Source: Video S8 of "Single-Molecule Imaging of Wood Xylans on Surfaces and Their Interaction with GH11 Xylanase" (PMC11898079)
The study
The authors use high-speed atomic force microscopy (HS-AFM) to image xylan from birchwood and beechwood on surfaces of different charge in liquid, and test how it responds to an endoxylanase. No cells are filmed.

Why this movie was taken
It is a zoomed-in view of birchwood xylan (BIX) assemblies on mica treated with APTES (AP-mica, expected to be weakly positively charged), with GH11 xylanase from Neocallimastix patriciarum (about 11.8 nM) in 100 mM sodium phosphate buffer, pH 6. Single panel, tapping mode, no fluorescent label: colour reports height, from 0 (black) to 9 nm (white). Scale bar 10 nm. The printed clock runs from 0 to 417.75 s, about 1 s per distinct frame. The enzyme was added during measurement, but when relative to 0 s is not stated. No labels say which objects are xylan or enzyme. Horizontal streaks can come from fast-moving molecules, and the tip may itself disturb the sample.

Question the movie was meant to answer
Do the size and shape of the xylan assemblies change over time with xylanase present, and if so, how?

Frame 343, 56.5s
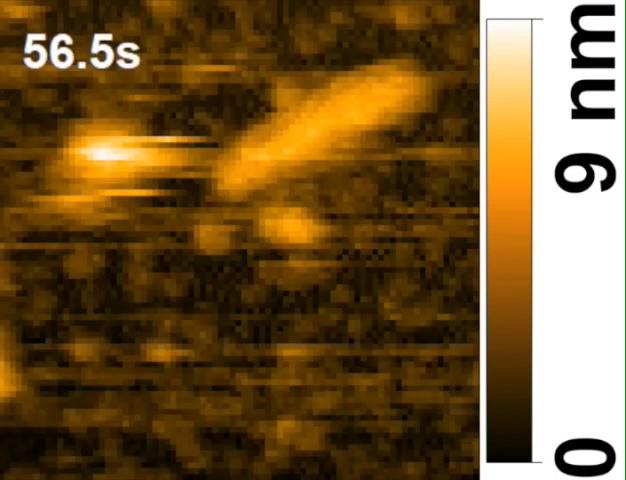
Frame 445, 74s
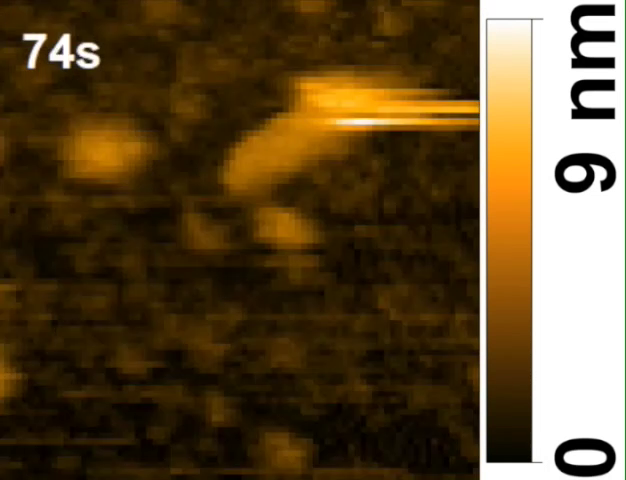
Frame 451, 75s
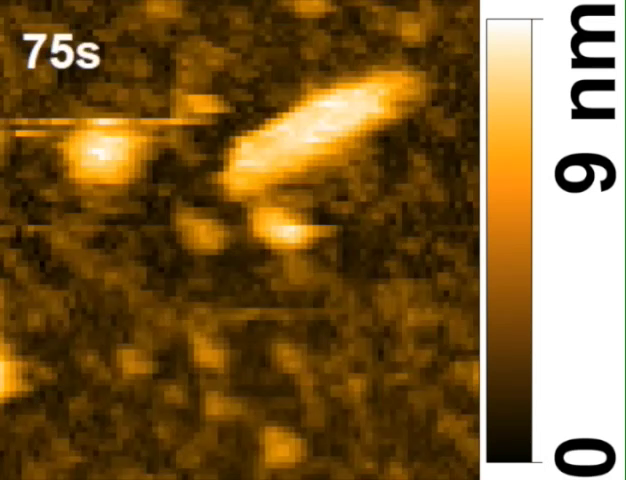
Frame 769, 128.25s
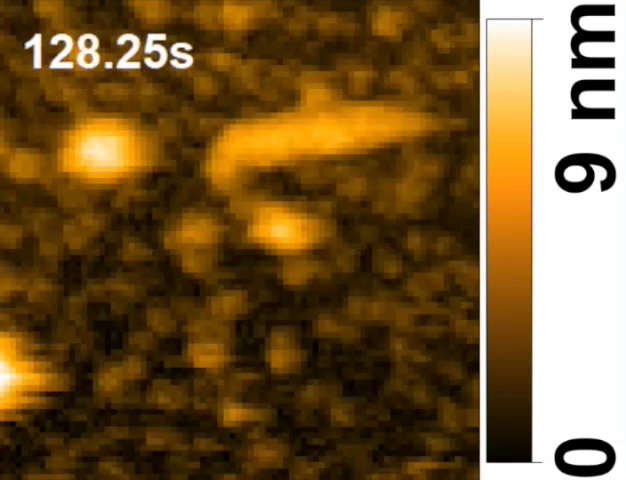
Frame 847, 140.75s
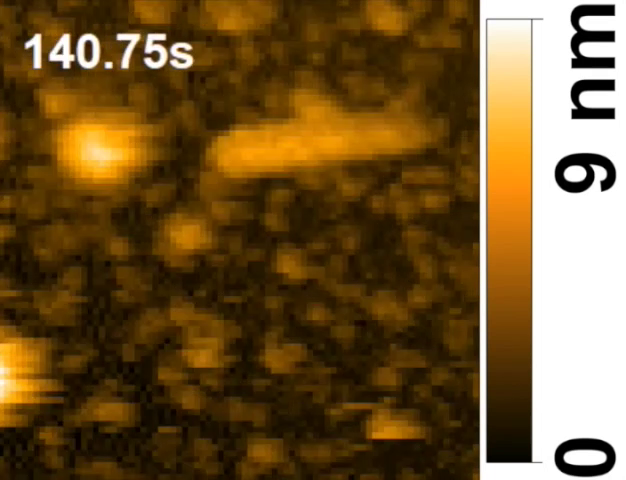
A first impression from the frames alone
Abrupt collapse to a resistant core, while the orderly rod keeps eroding. Seen: the mass loses its flanks from about 37 s. Between about 55 and 58 s it drops to a compact core roughly 15 nm across. That core then changes little for about 350 s, while the straight rod in the same field shortens and falls from matching the core in height to about half of it. Established: xylanases act best on accessible, unsubstituted xylan, so a tightly ordered rod might be expected to resist longest. Inference: the core may be highly substituted or densely packed xylan, or may not be xylan at all (for example a lignin-rich residue or a protein aggregate) that had loose xylan around it. The two-second collapse looks more like a piece detaching than steady digestion.

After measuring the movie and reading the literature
Loose xylan clump sheds; its core outlasts rod
In one movie, a bulky streaky clump beside a xylan rod shrinks for nearly a minute, loses its last tall part within 1-2 seconds and leaves a 15 nm lump that loses less height than the rod over five minutes, but every frame's brightness is rescaled, and a similar clump vanishes in a control without enzyme.

What could not be tested comes first: there are no raw heights, no enzyme-free birchwood mass and no composition data, and the nearest control came out against an enzyme cause for the sudden loss. Everything below is one core against one rod in one movie.

The main trap is display. The colour bar says 9 nm throughout, but each frame reaches nearly full scale (median maximum 8.93). In Fig. 3a the rod does not brighten at 75 s, while in the movie it turns almost white after the mass shrinks. The movie was stretched frame by frame, so the tallest object always looks unchanged. I used shapes and within-frame ratios.

Read this way, the collapse is only partly abrupt. The mass loses half its area over the first 50 s (428 to 217 nm2), flickering between broad and compact views. Near 57 s a last step removes about half of the remaining volume: core/rod height falls from 1.53 to 1.20, while the paper's own rod volume is flat. Streaks and flicker suggest loose material dragged by the tip, an inference. In the enzyme-free beechwood control S12, one similar tall streaky mass disappears within about 3 s while the rods stay, with the same jump in display gain. It lies at the frame edge, but such an abrupt loss cannot be credited to the enzyme.

The surviving core keeps its footprint, 15-19 nm wide and 131-179 nm2, until about 400 s. Core/rod height doubles, from about 1.2 to 2.3-2.4, then slips to 2.2, and the rod shortens from 43 to 31 nm. So the core lost less height than the rod. Whether it lost almost none is unsettled: a match by eye to Fig. 3a suggests within 20%, but Fig. S5 combined with my rod sizes suggests about 38%. Part of the rod's drop accompanies a turn near 100 s.

Why the core lasts is open: small exposed edge, dense packing, lignin or protein all fit. None of the 5 other movies opened shows a collapse to a durable compact core; assemblies lost in S6 and S10 leave thin remnants or dots.

The paper reports shrinkage, stepwise breakdown and possible tip distortion, and plots only the rod; Fig. 3a crops out the core. The nearest opened study reports 11.5 nm aggregates after GH11 treatment of xylan films. What is left as new is one unreported, unreplicated example. Raw heights and enzyme-free imaging of similar clumps would settle it.

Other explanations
1. Tip sweeping alone, enzyme irrelevant to the step. For: S12 without enzyme; streaks from 0 s. Against: long gradual decline first; paper says assemblies are otherwise stable without enzyme. About 40%, overlapping the best explanation.
2. Core constancy is a display artefact. For: per-frame stretching; the Fig. S5 estimate of about 38% core loss. Against: core/rod is scale-free and doubles; area holds to about 360 s. It can explain the constant brightness and hide real core loss (about 60% that some is hidden), but not the ratio.
3. The rod lost height for its own reasons (turning, rolling, shedding a layer near 100 s). For: angle change; ratio already rising, 1.25 to 1.59 from 80 to 108 s. Against: the ratio keeps rising to about 300 s. Partial contributor, about 30%.
4. Chemically distinct core: highly substituted xylan, lignin-rich residue or protein. No composition data. GH11 is described as docking at methylglucuronic acid, so substitution need not protect. About 15% for any one.
5. Geometry: a squat lump exposes less edge per volume. Untested, about 30%.
6. Parachuting or feedback artefact before 57 s. For: streaks along the fast axis. Against: the extent across scan lines also falls (17 to 11 nm) while rod width holds at 11-12.5 nm; the left-edge object still streaks later in the supplied sheets. Inflates early width, not the whole effect.

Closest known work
PMC11170953 (opened, passages around search words), nearest: xylan films under a GH11 xylanase by HS-AFM; in pure xylan films, aggregates of 11.5 +/- 3.3 nm height are present after degradation, read as shorter-chain degraded xylan; SPR loss in a lignin-containing film is fast then slow. Same: compact aggregates left after GH11 action. Differs: films on cellulose, aggregates said to form during degradation. Left as new: one lump followed in time beside a rod that thins more, n = 1.
PMC11898079 (source, opened): rod loss and stepwise breakdown reported; mass and core not.
Not opened, abstract openings only: PMC12993250 (glucuronoxylan aggregation in water and DMSO); PMC9107766 (lignin lowers xylan hydrolysis by GH11); PMC13010264 (time-lapse AFM of slowing cellulose conversion).

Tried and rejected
Decoded colour as true nm: rejected, frames are auto-stretched. Background texture as an absolute ruler: weak, particles accumulate. First S12 mass box touched the panel border and gave constant values; redone inside the panel, where the residual 0.57 is probably the neighbouring bent assembly. Scaling test on S6, S11 and S12 saturated by axes or text, not used. Streak metric did not separate before and after cleanly, so streaks rest on inspection. Fig. 3a and S5 were read by eye, and they disagree on how much height the core kept. My earlier statement that the core kept its height within about 20% is withdrawn.

